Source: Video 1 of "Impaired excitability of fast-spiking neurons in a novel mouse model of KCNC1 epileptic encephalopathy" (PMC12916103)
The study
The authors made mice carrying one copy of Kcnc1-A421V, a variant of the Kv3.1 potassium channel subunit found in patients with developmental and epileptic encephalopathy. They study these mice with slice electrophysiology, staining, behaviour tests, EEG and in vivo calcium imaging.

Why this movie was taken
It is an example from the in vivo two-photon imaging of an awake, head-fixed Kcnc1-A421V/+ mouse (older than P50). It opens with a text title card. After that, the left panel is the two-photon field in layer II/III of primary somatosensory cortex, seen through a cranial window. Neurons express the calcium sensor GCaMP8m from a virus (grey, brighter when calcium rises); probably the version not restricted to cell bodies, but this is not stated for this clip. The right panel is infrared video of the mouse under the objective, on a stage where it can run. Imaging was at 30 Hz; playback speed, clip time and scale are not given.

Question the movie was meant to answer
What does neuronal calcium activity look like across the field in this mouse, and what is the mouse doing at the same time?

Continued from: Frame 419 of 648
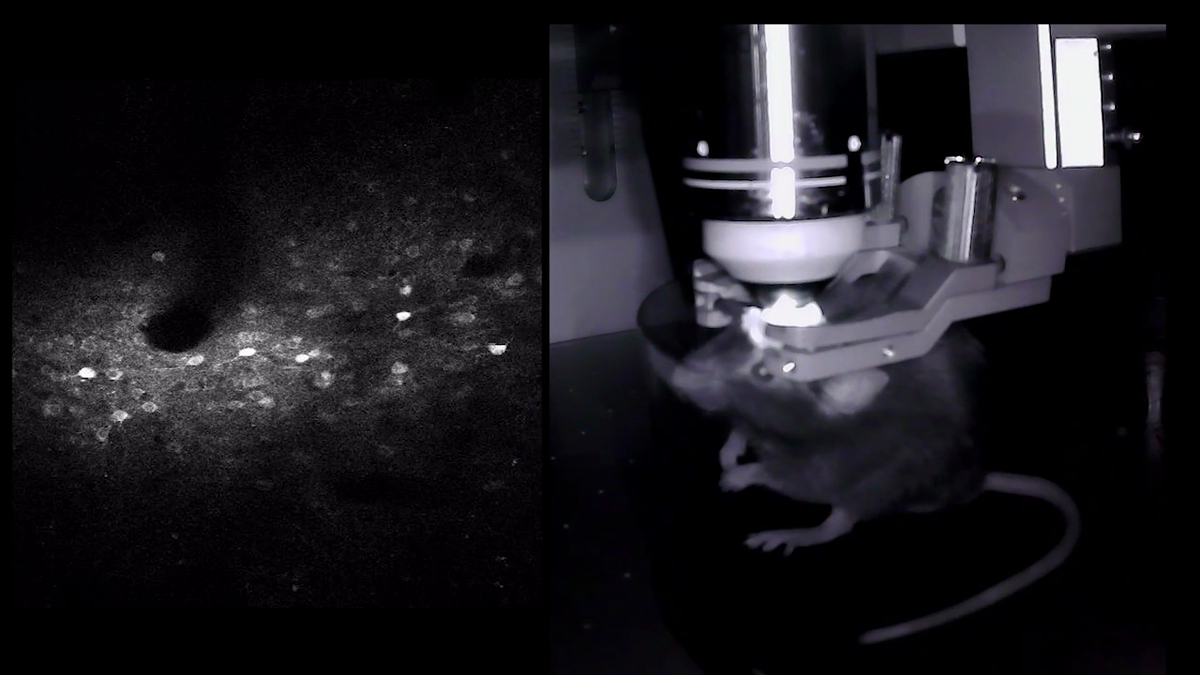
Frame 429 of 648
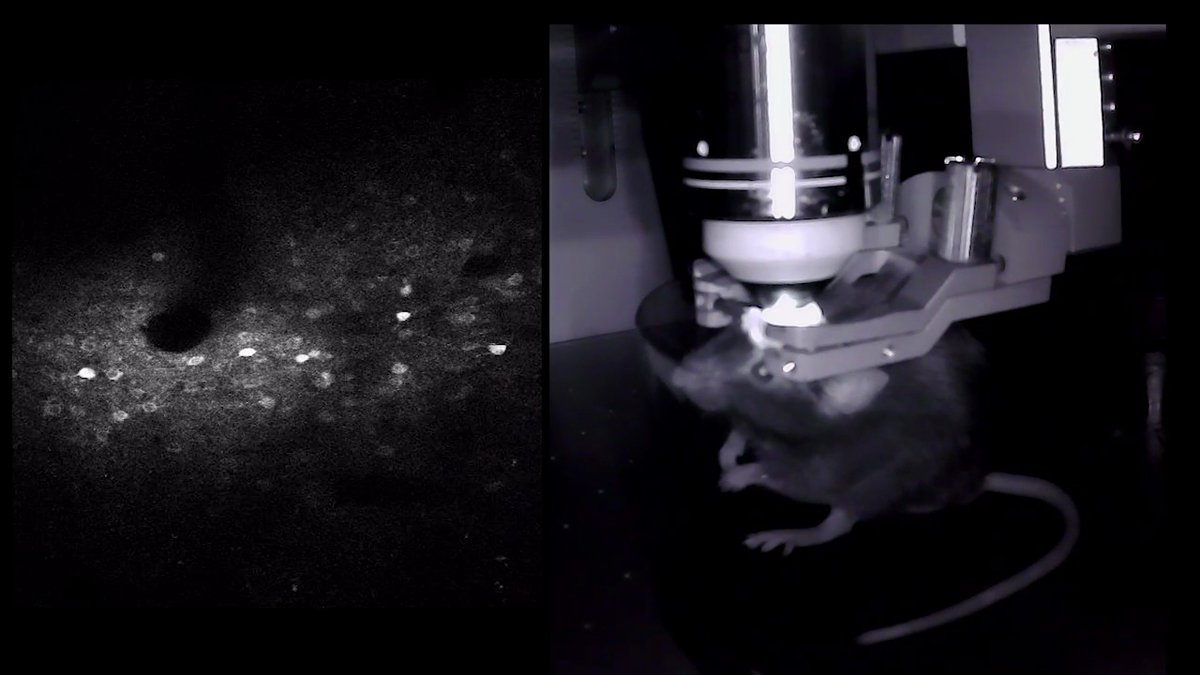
Layer II/III is in the late tail of its recovery, as calcium left over from the discharge now drains mainly from cell bodies. Several somata below the vessel lose contrast, including the rings farthest below it and one of a neighbouring pair, while the neuropil around them changes much less and dims only slightly by the end. This fits the slower somatic clearance expected after one volley, with pumps and exchangers still restoring resting calcium once the faster decay in thin processes is largely over.

Small depth changes probably still contribute: a fine neurite near one ring becomes clearer midway and then fades, and the process leaving a persistently bright soma also weakens, while that soma stays bright. Renewed spiking is therefore not needed to explain these changes.

No second synchronous rise appears, and the mouse stays still with its forepaws raised. Cortex and behaviour are both returning to the quiet state, although the circuit's underlying excitability is not measured here.

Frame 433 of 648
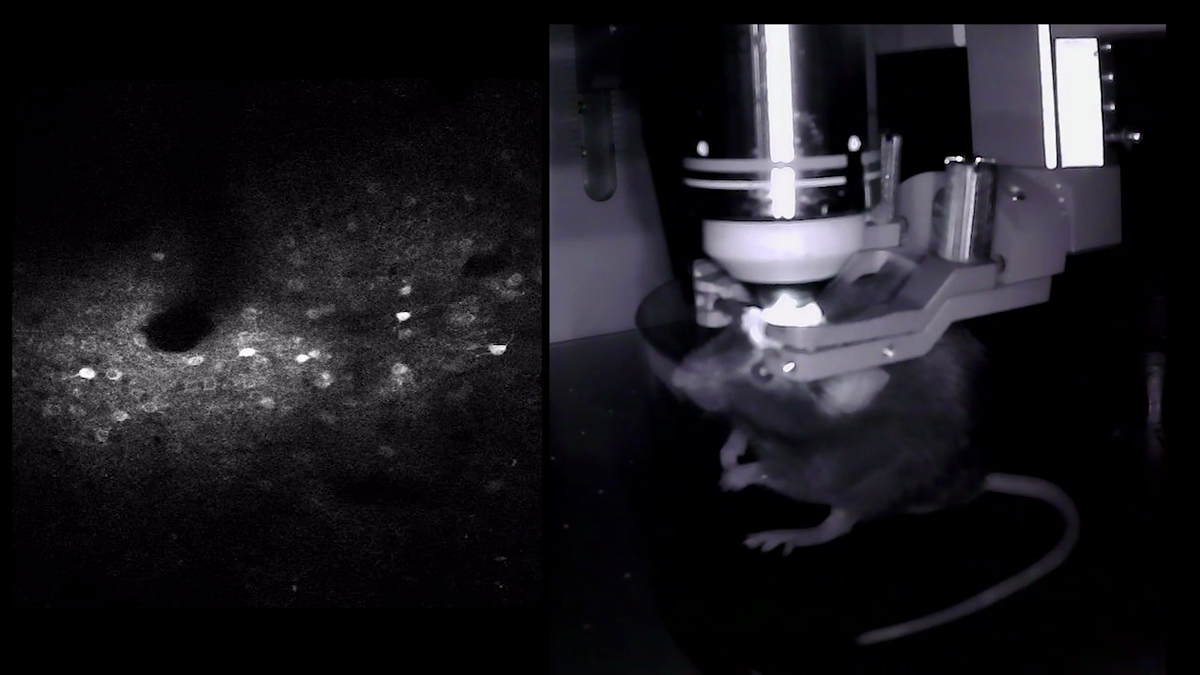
Layer II/III ends its recovery and resumes ordinary baseline fluctuation. In the one new calcium image of this interval, neuropil brightens by about a seventh across the labelled tissue, starting from one of its lowest levels. It only reaches the middle of the range already seen before the discharge, and the step is a small fraction of the discharge itself. Shared input to dendrites and axons, from local or distant sources, is a sufficient explanation, and no failure of inhibition needs to be invoked. In normal awake cortex, neuropil is also correlated over hundreds of micrometres (PMC5519560).

Very few somata take part. One faint ring of a pair below the vessel becomes clearer while its partner does not, which suggests at most a brief, cell-specific spiking bout. The late-starting soma in the dimmer tissue continues to fade.

The mouse makes only slight movements of its snout and forepaws, far smaller than the earlier jerk, and its hind foot and tail stay in place. Weak, shared fluctuation in the cortex and near-stillness in the animal therefore go together here, as they did before the discharge.

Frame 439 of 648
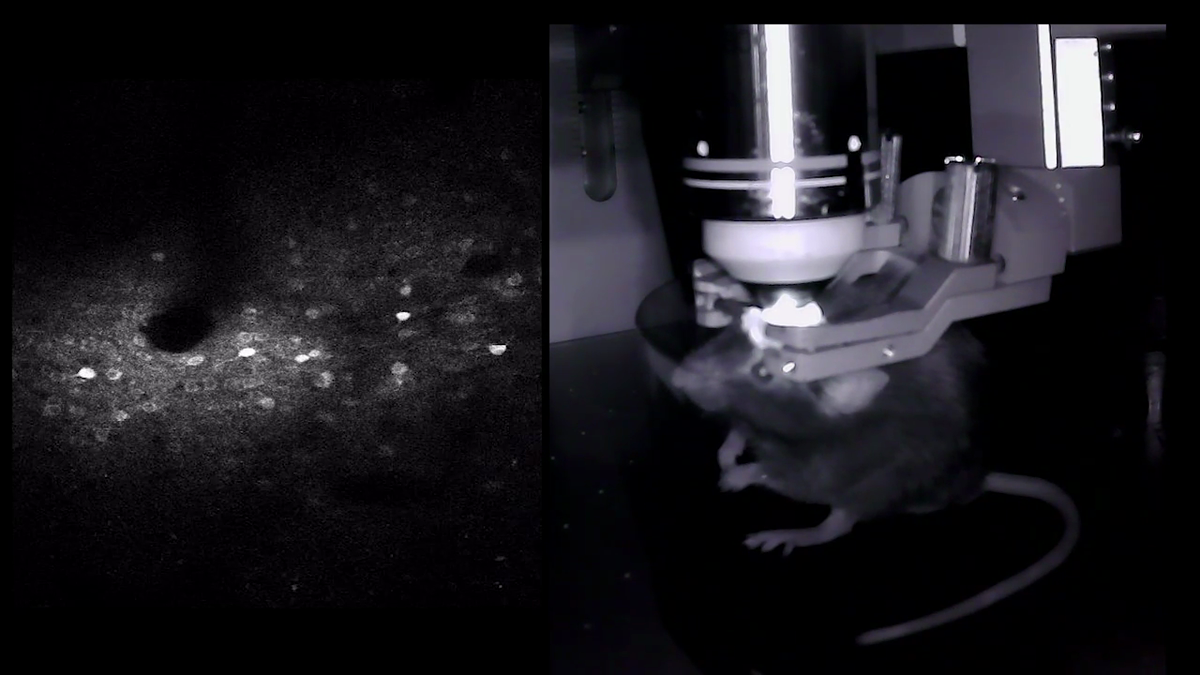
Layer II/III falls back to the low end of its resting range: in the next calcium image, the neuropil loses almost all of the small rise that preceded it. The persistently bright somata hold their position and nearly all of their signal, so loss of light or a large focal shift is unlikely. The input to axons and dendrites has probably eased, and thin processes clear calcium quickly. A rise and fall of this size lies inside the spread seen before the discharge, so it does not by itself show that the network remains hyperexcitable.

Few cell bodies change with the neuropil. One ring of the pair below the vessel is still a little raised but weaker than before, while its partner is unchanged and other rings are close to their resting contrast. The somata recruited by the discharge have therefore mostly finished clearing calcium.

The mouse shows only slight snout and forepaw movement, with its hind foot and tail in place, and no jerk follows.

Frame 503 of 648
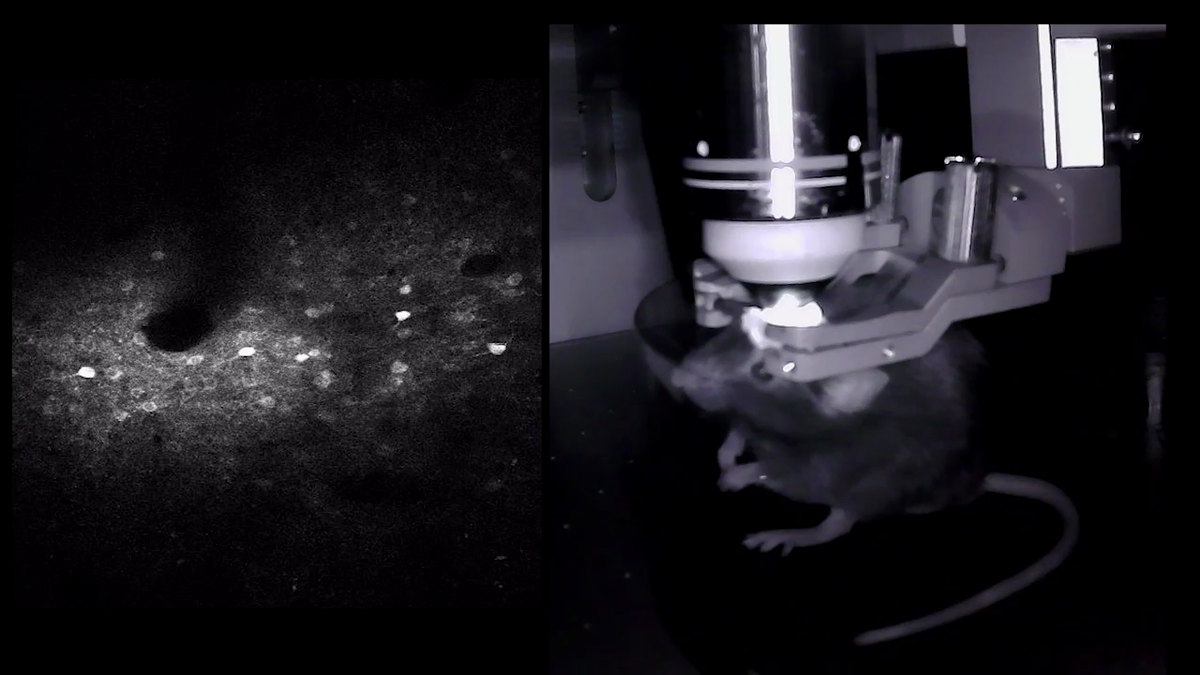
Layer II/III is back in its sparse mode, with neurons firing in separate bouts on a modestly varying neuropil. Several cells take turns: a ring beside the vessel brightens early and again at the end, a soma at the field's edge stays raised for a few images, and another soma on the vessel's other side rises a little later and lasts longer. The ring-shaped neuron below the vessel becomes active again in the second half. Different timing in different cells fits separate spiking, as it did before the discharge. A slight sideways settling of the tissue early in the interval could blur or sharpen single rings, but it does not match these staggered courses.

Neuropil calcium wanders within its earlier range, dips near the middle and is higher by the end around and below the vessel, with few somata joining that last step. Shared synaptic input with little local spiking is a plausible source. In normal awake cortex, neuropil also fluctuates with arousal and incoming input, so this is not evidence of failing inhibition.

The mouse stays nearly still, so this activity has no visible motor counterpart, unlike the earlier discharge.

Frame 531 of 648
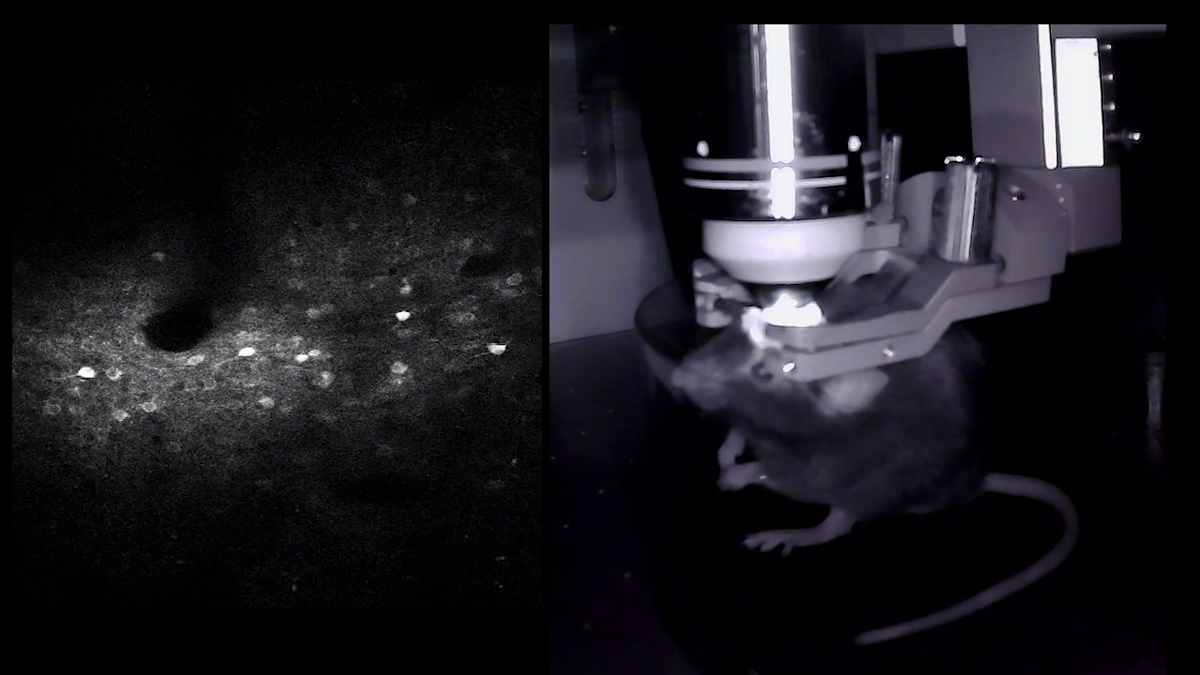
Layer II/III drifts back toward its sparse baseline, as the modest neuropil calcium elevation subsides without becoming a discharge. The signal around and below the vessel stays fairly high at first, then weakens unevenly and is lower by the end. This decline is slower than the steep fall after the main discharge, which fits asynchronous input tapering off better than a single volley ending. It supports my earlier suggestion of ordinary awake fluctuation, although weak hyperexcitability is not excluded.

Somata do not follow the neuropil together. A ring beside the persistently bright cell near the field's edge emerges early and remains clear, and another below the vessel is sharper by the end. Local spiking could sustain their calcium, but a neurite from the bright soma beneath the vessel stands out midway and then weakens, and the second vessel profile blurs, so a slight depth change is at least as likely.

The mouse keeps its forepaws, hind paw and tail still, with no further jerk.

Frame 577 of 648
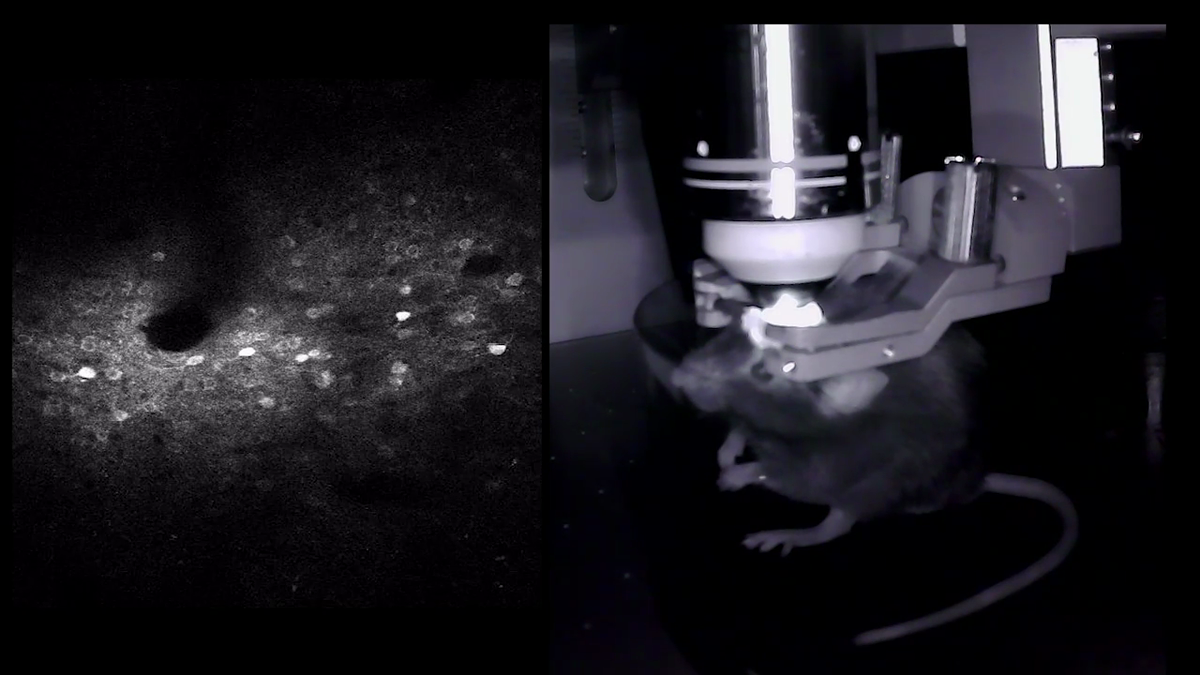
Layer II/III produces its clearest shared activation since the discharge, though a far weaker one. Neuropil varies within its usual range for most of the interval, then brightens by about a sixth in the last image, on both sides of the vessel and most strongly in the tissue toward the second vessel profile. About a fifth of the monitored cell-body positions rise with it, several times more than in any earlier resting fluctuation.

Most of these neurons are ones that also lit up during the discharge. That overlap points to a real, partial recruitment of the same network, because a depth change would be unlikely to pick out the same cells. Strong recurrent connections, or shared input to these neurons, could make them the first to join. Recurring partial recruitment makes raised excitability a little more plausible, but ordinary arousal or sensory input could do the same.

Other bouts stay private. A soma near the second vessel profile fires shortly before the shared rise, and one ring of the pair below the vessel brightens just before it and falls as the others rise. The mouse keeps its forepaws, hind foot and tail essentially still, so no jerk accompanies the rise so far.

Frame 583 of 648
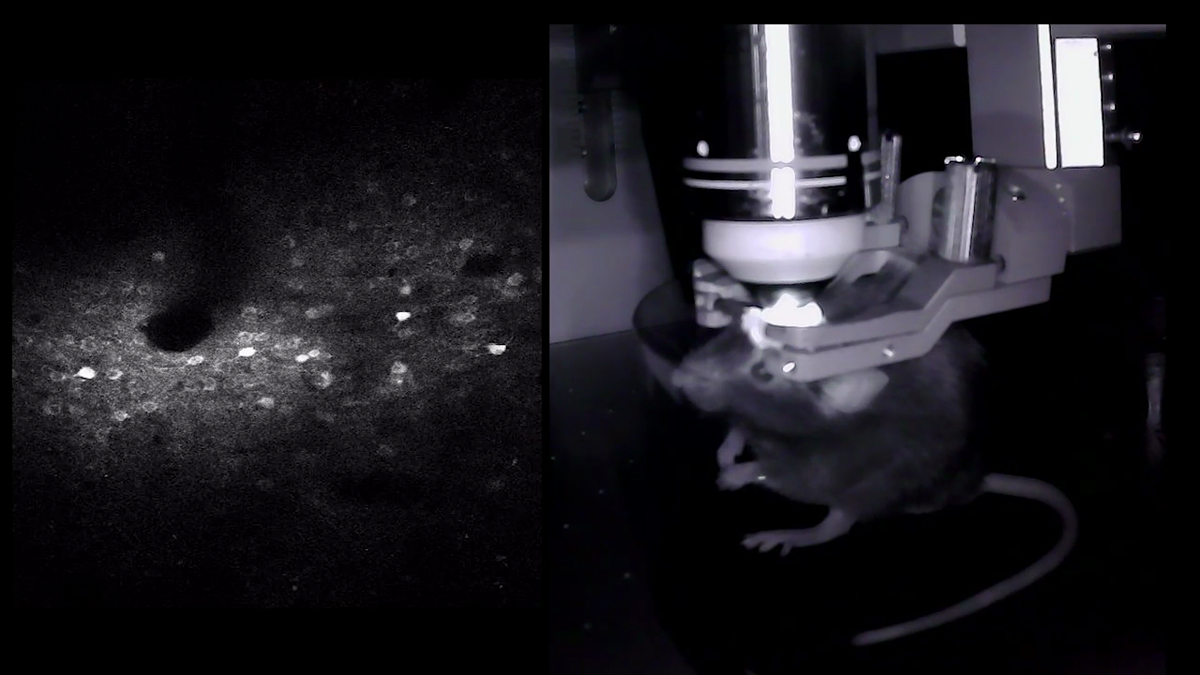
Layer II/III is already letting go of its latest shared activation. By the next calcium image, the neuropil has lost about four fifths of its rise across the labelled tissue, around the vessel and toward the second vessel profile. The persistently bright somata keep their signal and places, so dimmer illumination or a large depth shift is unlikely. Common drive to axons and dendrites has probably stopped or fallen sharply, making this a brief pulse like the discharge in form, but much smaller and with far fewer neurons.

Somata lag behind. About half of the recruited cells are still above their resting level, including the soma just beneath the vessel and several on both sides of the vessels, as expected if cell bodies clear calcium more slowly than thin processes. One ring of the pair below the vessel does the opposite and brightens again while its partner stays flat, so that neuron is probably starting another spiking bout of its own.

The mouse makes only slight snout and forepaw movements, with its hind foot and tail in place, so this pulse passes without a visible jerk. Its brevity does not separate mild hyperexcitability from ordinary awake input.

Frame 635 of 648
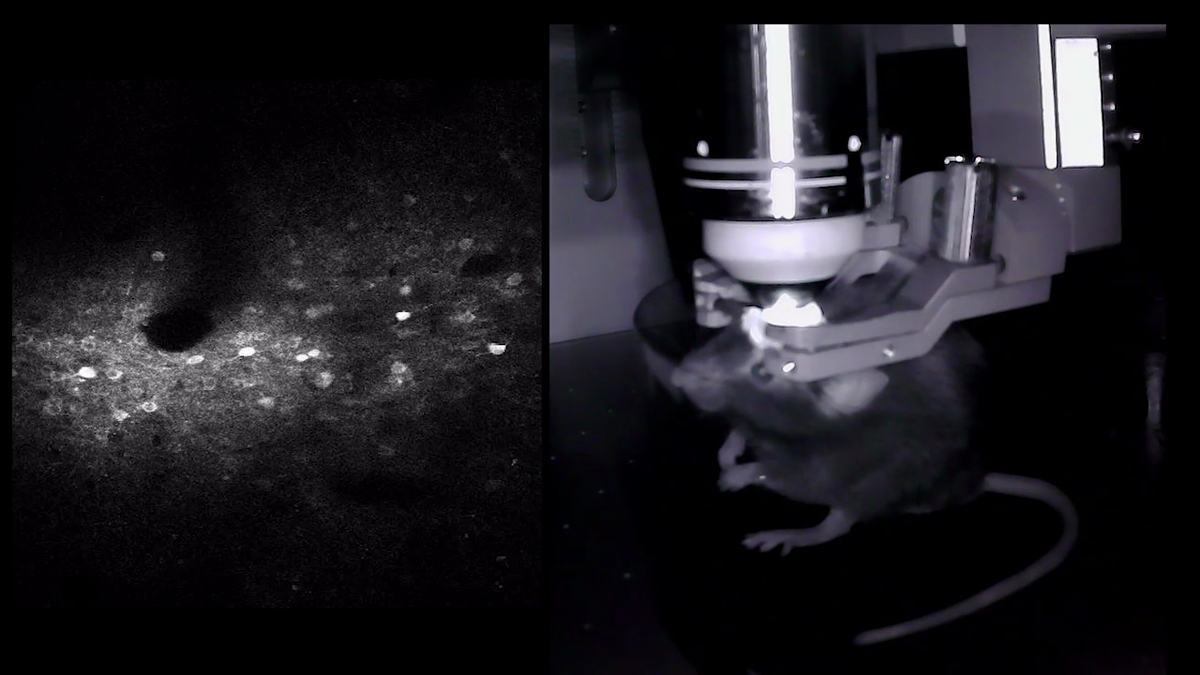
Layer II/III passes through a series of small neuropil fluctuations and ends with an abrupt local activation. Calcium dips near the middle of the interval, partly recovers, eases again, and then jumps in the last image in the sensor-rich tissue beside and below the vessel. There it reaches about a third above its resting level, while tissue toward the second vessel profile gains little. The sudden, regional rise fits a burst of shared input to one patch, or local recurrent firing, better than a gradual build-up of asynchronous activity.

Somata in that patch join unevenly. The ring-shaped neuron below the vessel becomes much brighter, probably a local spiking bout. Earlier in the interval, one ring of the pair below the vessel reaches its brightest point and then fades over several images while its partner stays flat, so this was that cell's own firing. A soma next to the vessel also has a brief bout on the way. The persistently bright somata stay in place throughout.

The mouse stays nearly still. Among the activations sampled here, only the main discharge coincided with a jerk-like movement. That single pairing suggests that broad recruitment matters for movement, but cannot establish a causal link, and without a wild-type comparison the weaker rises cannot be assigned to A421V.

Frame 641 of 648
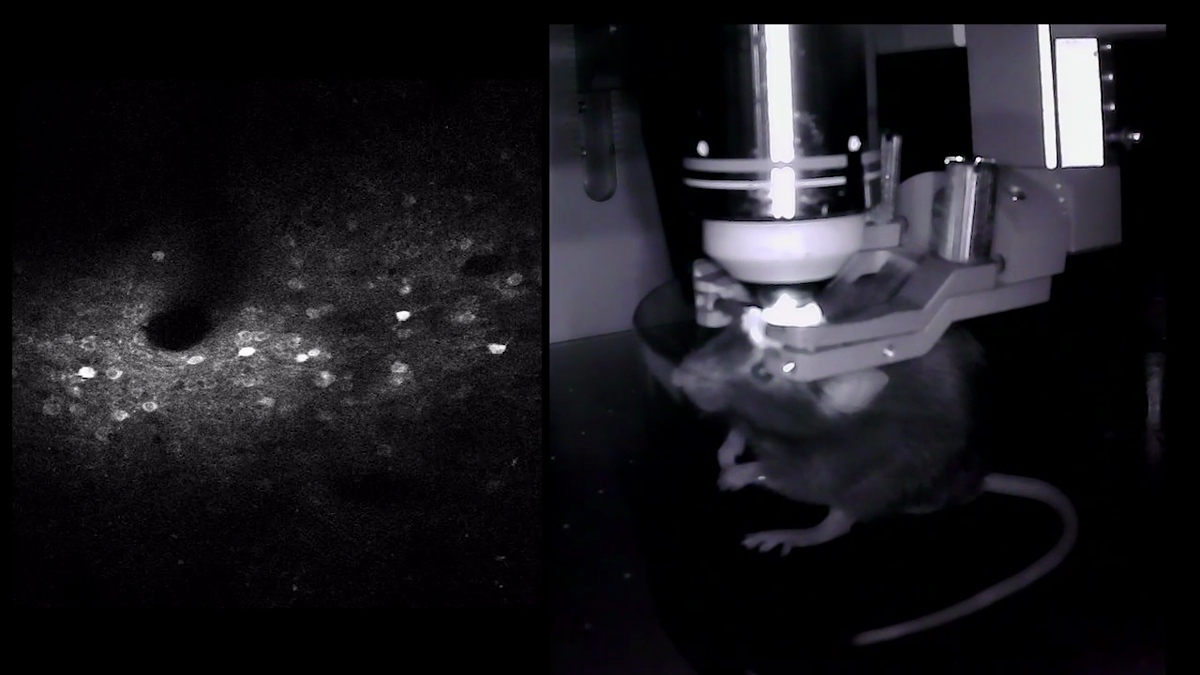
Layer II/III ends its latest activation without building into another discharge. The regional neuropil calcium beside and below the vessel drops by the next calcium image, losing as much as it had just gained, and the persistently bright somata keep most of their signal. Common input to that patch has probably stopped, and thin axons and dendrites clear calcium fast. A rise and fall confined to neighbouring images makes this a short, local pulse that limits itself.

The ring-shaped neuron below the vessel barely changes against the darkening neuropil, as expected if a spiking bout has just taken place in it and its cell body clears calcium more slowly. A small soma in the same sensor-rich patch is slightly brighter than before, so a little private firing continues. The rings of the pair below the vessel stay close to their resting contrast, so they give no sign of renewed firing.

The mouse keeps its posture with no visible jerk, and the cortex is again close to its sparse resting state.

